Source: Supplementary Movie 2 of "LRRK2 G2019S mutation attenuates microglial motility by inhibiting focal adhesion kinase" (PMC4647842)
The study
The authors ask whether LRRK2, a kinase gene linked to familial Parkinson's disease, affects the movement of microglia, the macrophages of the brain. They use cultured microglia, mice carrying the G2019S mutation, and cell lines.

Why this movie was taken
It compares two stable lines of the mouse microglial cell line BV2: LRRK2-KD, expressing a small hairpin RNA against LRRK2 (clones chosen for under 20% of basal Lrrk2 mRNA), and NT, expressing a non-targeting hairpin as control. The text describes these as spontaneous movements, without an added activator such as ADP. Images are greyscale transmitted light (phase-contrast appearance), 20X objective, with no fluorescent marker. The cells were followed for 6 h; the frame interval of the movie is not stated, and the first and last frames show no clock or scale bar. Those frames each show one unlabelled field, and the fields differ, so the two lines may be shown one after the other; the order and the changeover point are not confirmed.

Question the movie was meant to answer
Does lowering LRRK2 change the shape or the movement of BV2 microglia over several hours, and if so, how?

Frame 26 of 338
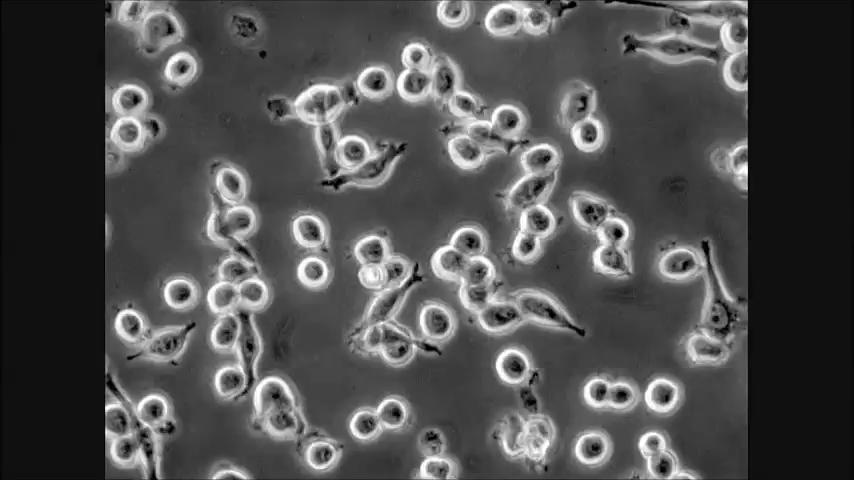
BV2 cells are immortalized mouse microglia, a stand-in for the brain's resident macrophages. Such cells generally crawl by polymerizing actin at a leading edge, anchoring it through integrin adhesions, and using myosin contraction and adhesion release to bring up the rear. LRRK2, a large protein with kinase and GTPase activities, has been tied in other work to the cytoskeleton and membrane traffic, so it could act on several of these steps. The experiment asks whether lowering it alters shape or spontaneous movement with no activator added. An opening title names this line NT-BV2, so these are the control cells, carrying a non-targeting hairpin and normal LRRK2.

Here most cells are round and compact, their bright phase halos indicating thick bodies with little spreading, as is common in semi-adherent BV2 cultures. A minority have flattened and polarized into spindles, drawing out one or two tapered processes with dark, slightly splayed tips that are probably attachment or exploratory sites. Many cells touch in pairs, chains and clumps; some pairs may be recent daughters, others chance contacts. One irregular, folded body near the lower edge could be ruffling, overlapping neighbours or dying. A single frame cannot show whether the spindles are migrating or simply stretched, nor whether the round cells are immobile, so shape is only a starting point.

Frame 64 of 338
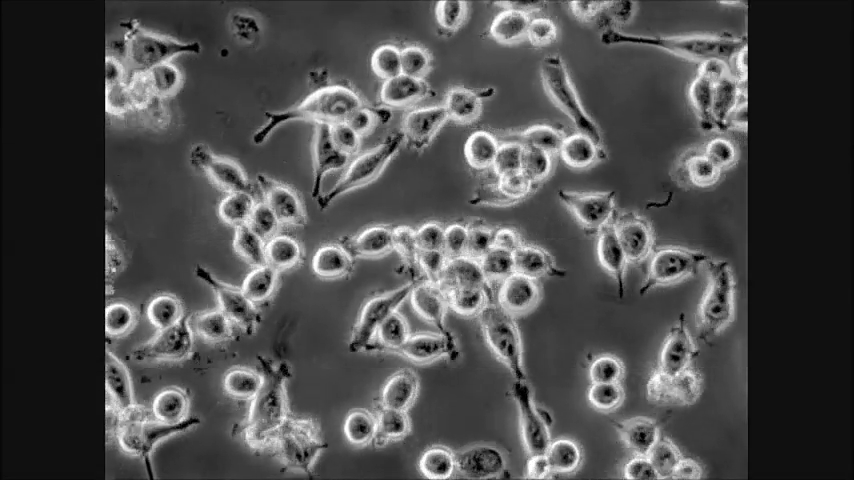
These NT control cells are motile without an added activator, and movement and shape are only loosely coupled. Some round cells shift and rearrange while staying compact: the central cluster grew as the overlapping group to its left and part of the chain from its upper right joined it. They may crawl on small contacts hidden under the halo, or be towed by neighbours; adhesion probably holds them once they meet, although attraction by a released signal cannot be excluded.

Other cells polarized. One oval cell drew out a thin tail while its body moved the opposite way to join the left-hand group, which fits slow rear release. By contrast, two spindles in the upper-left group lengthened but stayed nearly in place, so elongation alone does not mean migration. A round cell between them gave way to two smaller bodies, probably by division.

The folded body near the lower edge came apart into several cells: one flattened and moved away to the left, while another stretched into a spindle whose foot reached toward a round cell above. That round cell then elongated too and crawled up to the cluster. The folded body was therefore a pile of living, overlapping cells rather than one dying cell.

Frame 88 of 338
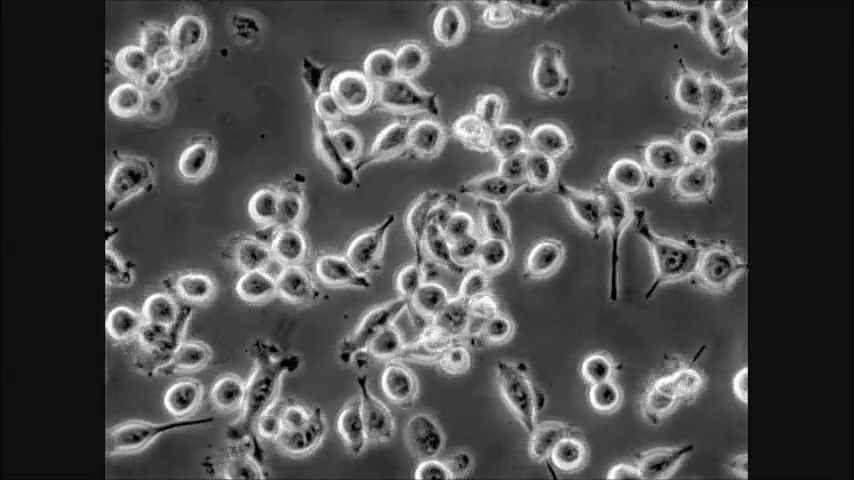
These NT control cells cycle between polarized and compact shapes, and their contacts are reversible. The clearest mover, right of the central cluster, advanced its body toward the neighbouring spindle while its rear tip stayed fixed, stretching into a long, thin tail. Its front evidently outpaced rear release: probably persistent rear adhesions resist actomyosin contraction. This cell has normal LRRK2, so slow rear release belongs to the baseline against which any change in adhesion turnover must be judged.

The arched cell at upper left withdrew its long process and became large and round, either through loss of adhesion or in preparation for division. Beneath the central cluster, a large round cell separated and then gave way to two smaller touching cells, which fits mitosis. Roundness therefore does not always mean low motility.

The cluster rearranged and lost its left-hand cells, while an oval cell on its right stayed almost still as neighbours withdrew. My earlier suggestion that adhesion holds cells after meeting was too strong. A round pair at lower right barely moved, so motility varies widely.

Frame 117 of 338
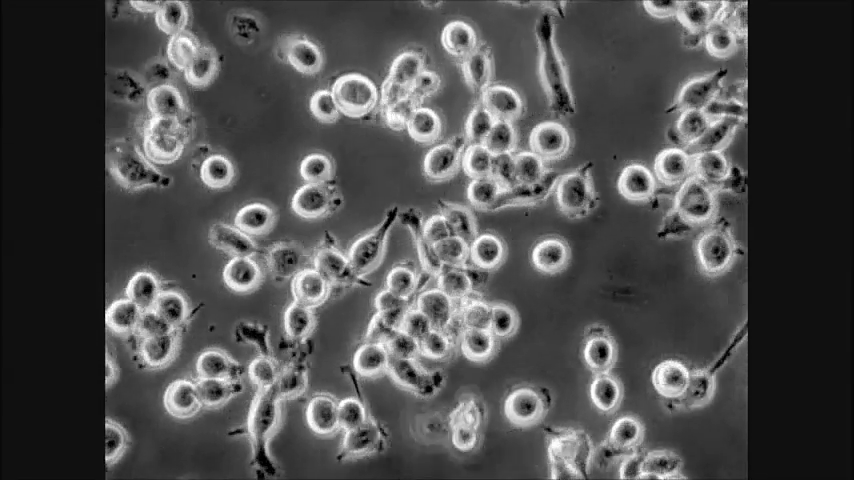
These cells alternate between anchoring and release, and many round cells are actively exploring. The long tail right of the central cluster persisted and then disappeared as its cell became compact. That supports my earlier idea of a stubborn rear: tension probably built until the adhesions gave way. The two-footed upper-left spindle likewise lost its lower foot and seems to have contracted toward the upper one, so being stretched in place was a stage before movement.

In the left-hand group, one cell of a round pair extended a thin dark fringe, probably an actin-rich lamella, away from its partner, pulled free and met another cell. An isolated round cell nearby showed such fringes on different sides in turn but moved little, suggesting protrusion without stable polarity.

The large round upper-left cell still has not divided, so mitosis remains unproven. Below the cluster, a flat cell faded beside an irregular bright body, through death, detachment or overlap.

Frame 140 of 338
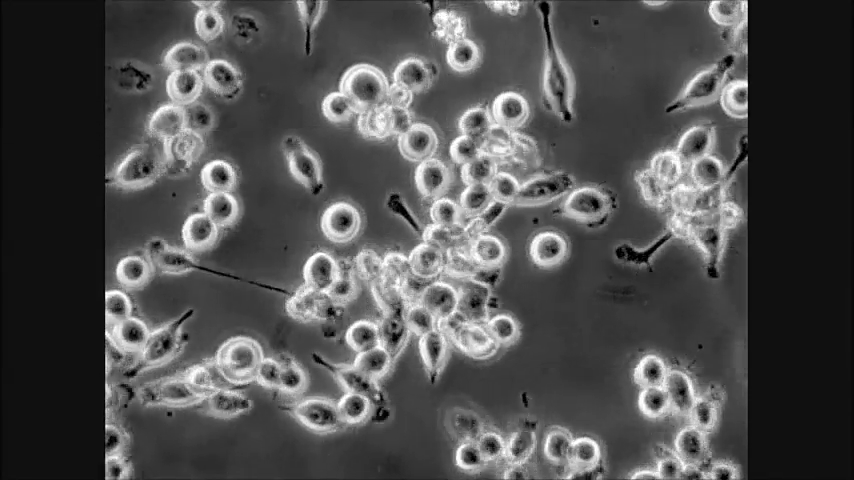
These cells can release adhesion abruptly or hold it for a long time. The two-ended spindle at lower left kept splayed feet at both ends, then collapsed within a few frames into a large round cell near where it had been stretched. Such a fast recoil suggests its adhesions gave way under actomyosin tension, although mitotic rounding could look similar. Nearby, a flat cell crawled away from its flat partner and joined the group beside the central cluster, leaving a thin, straight, lengthening strand between them. This is probably a membrane tether or an unreleased tail; a late division bridge is possible.

The upper chain and central cluster are now nearly continuous, while the right-hand group compacted and one of its cells sent out a splayed foot. Yet an isolated round cell beside them hardly moved.

The large upper-left cell remains undivided, making ordinary mitosis less likely. The faded cell below the cluster reappears as a thin, flat, shifting cell, so I now doubt death.

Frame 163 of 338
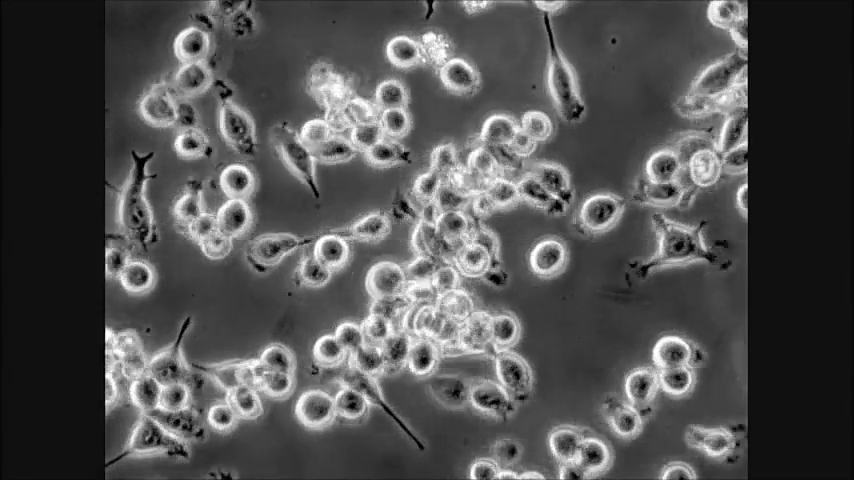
These cells divide as well as crawl, and division feeds directly into movement. The isolated round cell left of the central cluster gave way to two small, ruffled bodies, which then spread, elongated and moved apart, leaving a thin strand between them. This fits mitosis followed by daughters crawling in opposite directions; their traction probably stretches the cytokinetic bridge and may help sever it.

A spindle below the cluster reversed its polarity. It first crawled outward behind a broad, ragged foot, trailing a thin tail; then that foot narrowed into a tail, the old tail tip frayed into a new front, and the body moved back toward the cluster. A rear adhesion site can therefore become the leading edge when the first front fails.

The earlier long strand vanished within a few frames as its left-hand cell rounded, so its origin stays open. The lower-left cell that rounded abruptly has given way to smaller, irregular bodies, so mitotic rounding now seems likelier than simple recoil. The large upper-left cell developed a dark central bar, possibly a metaphase plate, before an irregular, bright cluster replaced it. That revives a prolonged, perhaps abnormal mitosis, though death is possible.

Beside the right-hand group, a flattened cell became star-shaped with several dark feet, probably competing protrusions without one dominant front. The nearby isolated round cell still barely moves.

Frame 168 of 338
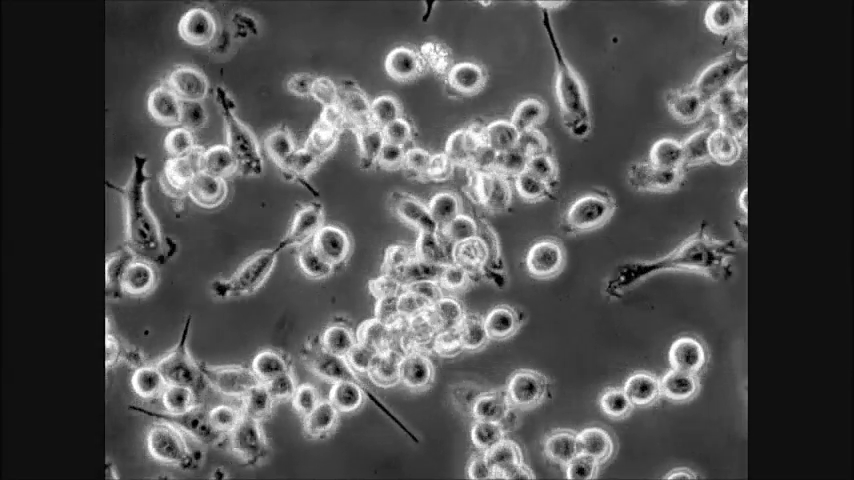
These cells convert competing protrusions into a single axis, and rearrange their groups by both crawling and dividing. The star-shaped cell beside the right-hand group lost most of its lateral feet and stretched into a two-ended spindle, one foot long and narrow, the other broad and ragged. Two ends probably still pull against each other, so it has an axis but no clear front. The isolated round cell near it stayed put. The cell that reversed below the central cluster pushed its body in among its neighbours while its rear tip held, so its tail lengthened to more than two round-cell diameters. A long tail on a fixed rear therefore forms with LRRK2 at its normal level.

The divided pair corrects my earlier picture: the daughters drew closer as their strand shortened, and they remain joined, so traction has not severed it. The left daughter fanned out dark feet, then narrowed toward one, while its sister stayed against a round pair.

Below the central cluster, another large round cell gave way to two smaller ones, fitting mitosis. The cluster's upper part separated from its lower part and linked up with the upper-left group. That group's bright mass pushed out a mobile lobe and opened into distinct bodies, making wholesale death less likely.

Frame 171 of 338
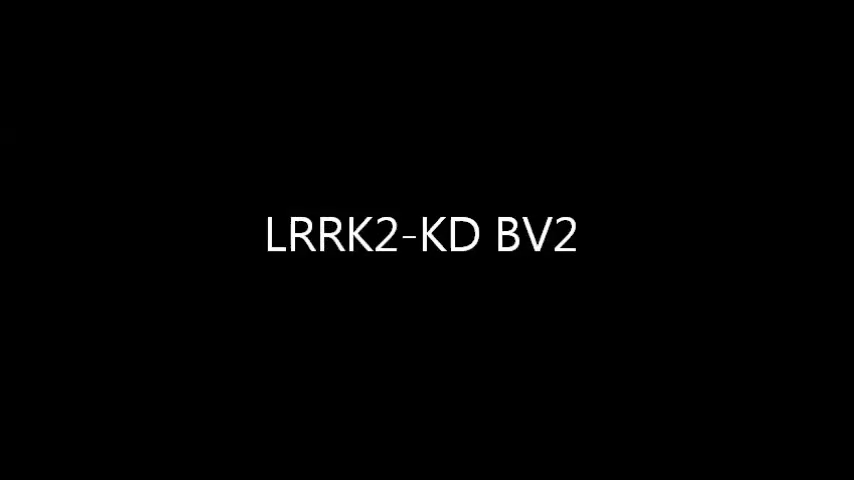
The cells did not visibly change before the field ended, so this interval adds no new behaviour; the star-shaped cell kept its two ends and the divided pair was still joined. A title now names LRRK2-KD BV2, so the NT control sequence is over and the knockdown line comes next. The slow rear release, polarity reversal, unstable protrusions, reversible clustering and divisions seen so far are the baseline of this line with LRRK2 intact and cannot be put down to its loss.

The knockdown can now test specific steps. If LRRK2 normally restrains protrusion or adhesion turnover, cells lacking it should hold a dominant front, release their rears sooner and travel farther; if it supports these steps, they should stay rounder or be stretched in place. Density, clumping and differences between clones could also alter movement, so one field per line can only suggest a cause.

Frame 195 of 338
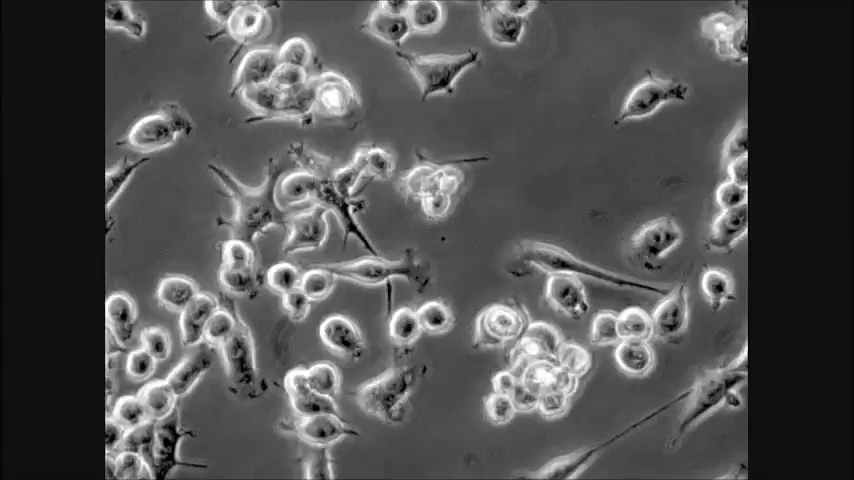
These cells, which the preceding title identifies as LRRK2-knockdown BV2, appear to be adhering and extending protrusions more widely than most of the NT controls. Many are flattened, with dark, ragged feet that are probably actin-rich lamellae. Several have a single axis: the central spindle has a broad, splayed foot opposite a thin tail, and a cell to its right tapers into a very long process. That would fit a dominant front whose rear is slow to let go, but one view cannot give direction or speed.

The loss of LRRK2 has not removed the other states. Triangular and branched cells still have competing feet, and round cells still form pairs and clumps. Two cells at lower right share a long, thin strand, either a tail or a division bridge. Bright, lumpy clusters may be piled-up or dying cells.

Abundant spreading argues against my option that knockdown keeps cells rounder, though clone or plating differences could also produce it. Whether they travel farther is still untested.

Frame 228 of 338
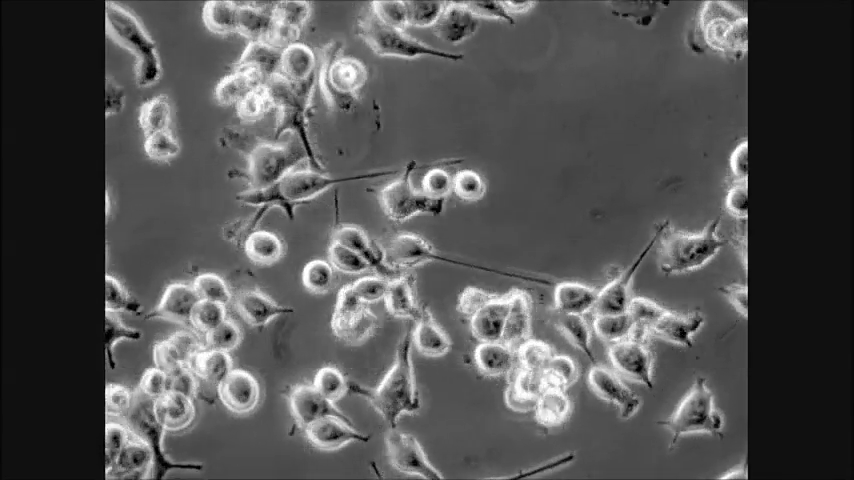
These LRRK2-knockdown cells turn polarity into net travel, and their broad foot is the working front. The long spindle beside the right-hand cluster crawled foot-first several cell widths toward the center. Its rear end also advanced but kept a long tail, probably because actomyosin pulled adhesions loose stepwise rather than all at once. The central spindle moved toward its foot and lost its tail within a few frames, so rear release varies here as it did in the NT controls. Persistent fronts fit loosened restraint, though two cells cannot show a difference.

Division continues without full LRRK2. A polarized cell at upper left and an isolated cell below the central group each rounded, then gave way to two ruffled bodies, which fits mitosis; the first stayed round for about 17 frames, roughly 40 min if the sequence spans the full 6 h. The lower-right strand detached from the upper cell and shortened toward the other, as a tether, tail or severed bridge might. One bright lumpy clump opened into a spread cell and two round ones, so it was piled up rather than dying.

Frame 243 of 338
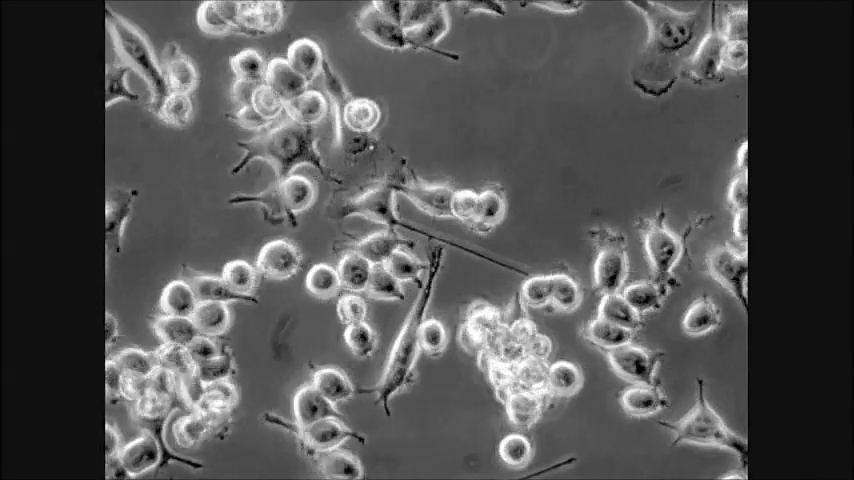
These LRRK2-knockdown cells can hold a direction, but a long tail does not stop travel, and losing one can end polarity. The tailed cell left of the right-hand group kept crawling away from it. Its tail stayed about as long while the far end crept forward, which supports stepwise rear release. At upper right, a thin, flat cell advanced into open space behind a broad, dark-edged fan, probably an actin-rich lamella.

Other cells lacked that persistence. The tailed cell beside the upper-left group kept its tail for a while, then lost it quickly and rounded against a flat neighbour, as tension-driven rear release or early mitosis might produce. A round cell below it sent fringes first one way, then the other, and barely travelled. The triangular cell below the center stretched into a two-ended spindle.

The right-hand group loosened into a column, while nearby clumps merged into a bright mass, by piling up or possibly cell death. Persistence is therefore cell-specific, so its link to knockdown remains tentative.

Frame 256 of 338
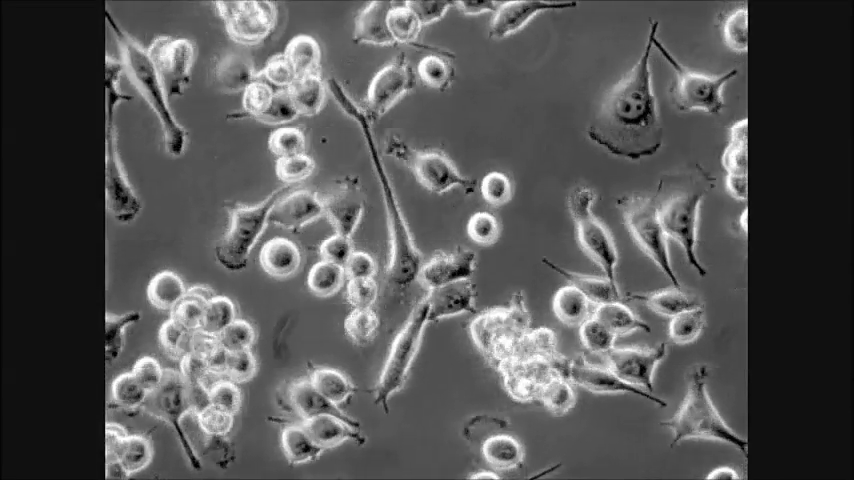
These LRRK2-knockdown cells can move their fronts far ahead of a fixed rear, so fast advance does not require prompt release. A flat cell beside the upper-left group drove its nucleus-bearing end several cell widths toward the center while its rear stayed anchored, drawing the cell into a long, thin stalk. Protrusion evidently outpaced rear adhesion turnover, as it did in at least two NT controls, though the stalk here is longer. The older tailed cell held its tail, then lost it within a few frames; it probably became one of the arched, flat cells left of center. Stepwise rear release can therefore end abruptly, and tail loss need not end spreading.

The star-shaped cell below the upper-left group withdrew its feet, rounded, pinched at its middle and became two cells, a clear division. Another cell rounded without dividing, then put out a fan and re-polarized, so rounding alone does not mark mitosis.

At upper right, the fan-fronted cell kept advancing and its rear tapered, while right-hand column cells elongated. Spread shapes remain common, but a nearby round cell hardly moved.

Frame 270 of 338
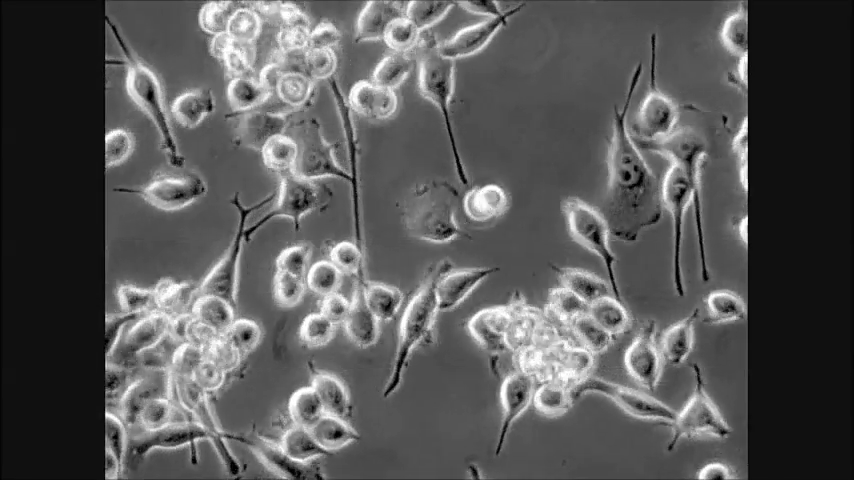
These LRRK2-knockdown cells repeatedly send their bodies ahead of anchored rears, so protrusion and rear release remain out of step. The spindle at top center crawled toward the upper cells, drawing out a thin tail that still ends beside a round pair. Two cells of the right-hand column also advanced upward, trailing long tails below. The stalked cell carried its body down to the central round cells while its rear stayed at the upper-left group; a flat neighbour now reaches the stalk with a process, perhaps using it as a foothold.

Release did occur at upper right, where the fan-fronted cell's rear tip let go and followed its advancing nucleus while the fan narrowed. Rear adhesion is therefore slow but not locked.

A large round cell left of center split into two within a few frames, a clear mitosis, and its daughters are still together. Similar tails in the NT controls mean that more frequent tails here can only suggest, not prove, an LRRK2 effect.

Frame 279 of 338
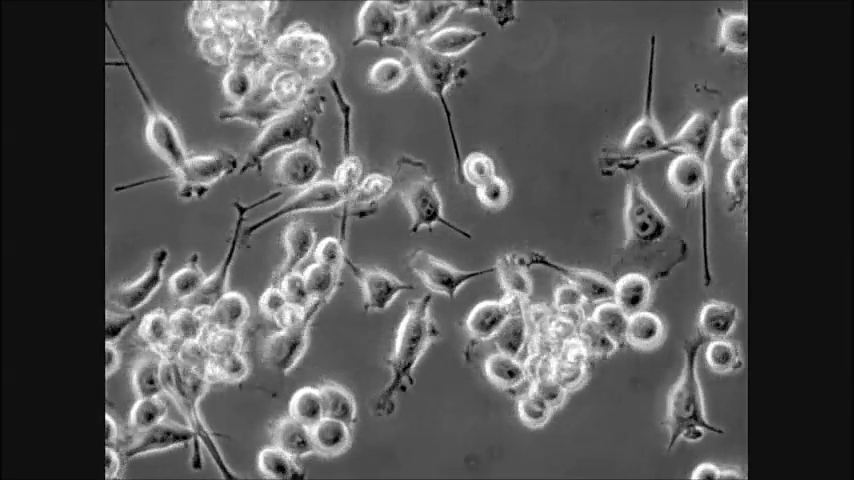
These LRRK2-knockdown cells regularly give up polarity, and lost tails now often lead to rounding rather than faster travel. One tailed cell of the right-hand column kept its rear for most of the interval, then dropped it and became round within a few frames, while its neighbour's tail held. A tailed cell under the right-hand cluster also rounded, and a spindle beside that cluster was drawn in. Actomyosin probably recoils the cell once its adhesions fail, though some may be entering mitosis.

Compact cells also travelled: a round pair from the top-center group moved several cell widths to the anchored stalk and stayed there. Hidden contacts, towing or drift could explain this. A branched cell reoriented the same way, its body moving toward the stalk while its old feet stretched into tails.

Polarity reappears too: the faint flat cell at center narrowed behind a ragged front, trailing a new tail. Knockdown thus leaves shape reversible, weakening my idea of a simply more persistent front.

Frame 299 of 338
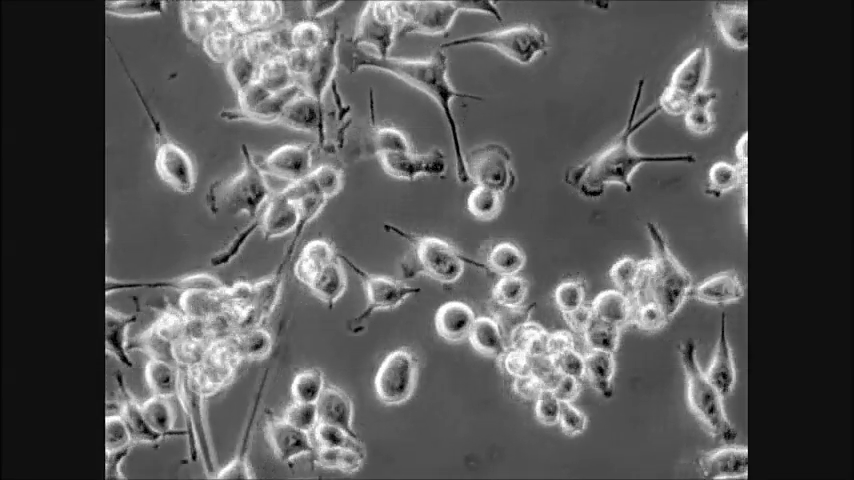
These LRRK2-knockdown cells can travel far on a rear that stays attached, so tail length records the mismatch between traction and release. The stalked cell's body crawled from the central round cells to the bottom of the field, fast at first, drawing its stalk out to about ten round-cell diameters; the passenger round pair ended up beside the triangular cell.

The column cell that had rounded gave way to two bright, ruffled bodies, so its rounding was mitotic and not only recoil. The remaining column cell dropped its tail within a few frames and became compact. The spindle below center kept its tail while its body shifted, then became a smooth oval, through recoil or mitotic rounding. The faint flat cell crawled upward, met a neighbour and lost its tail, but apparently kept a broad foot pointing a new way, so tail loss does not always mean rounding.

The fan-fronted cell reached the right-hand group, which loosened into a chain. Its upper neighbour crept behind a broad, ruffled front while several long, thin processes stayed out behind it. These are probably rear anchors rather than competing fronts, since only the ruffled end advanced. One of the top-center round pair began spreading.

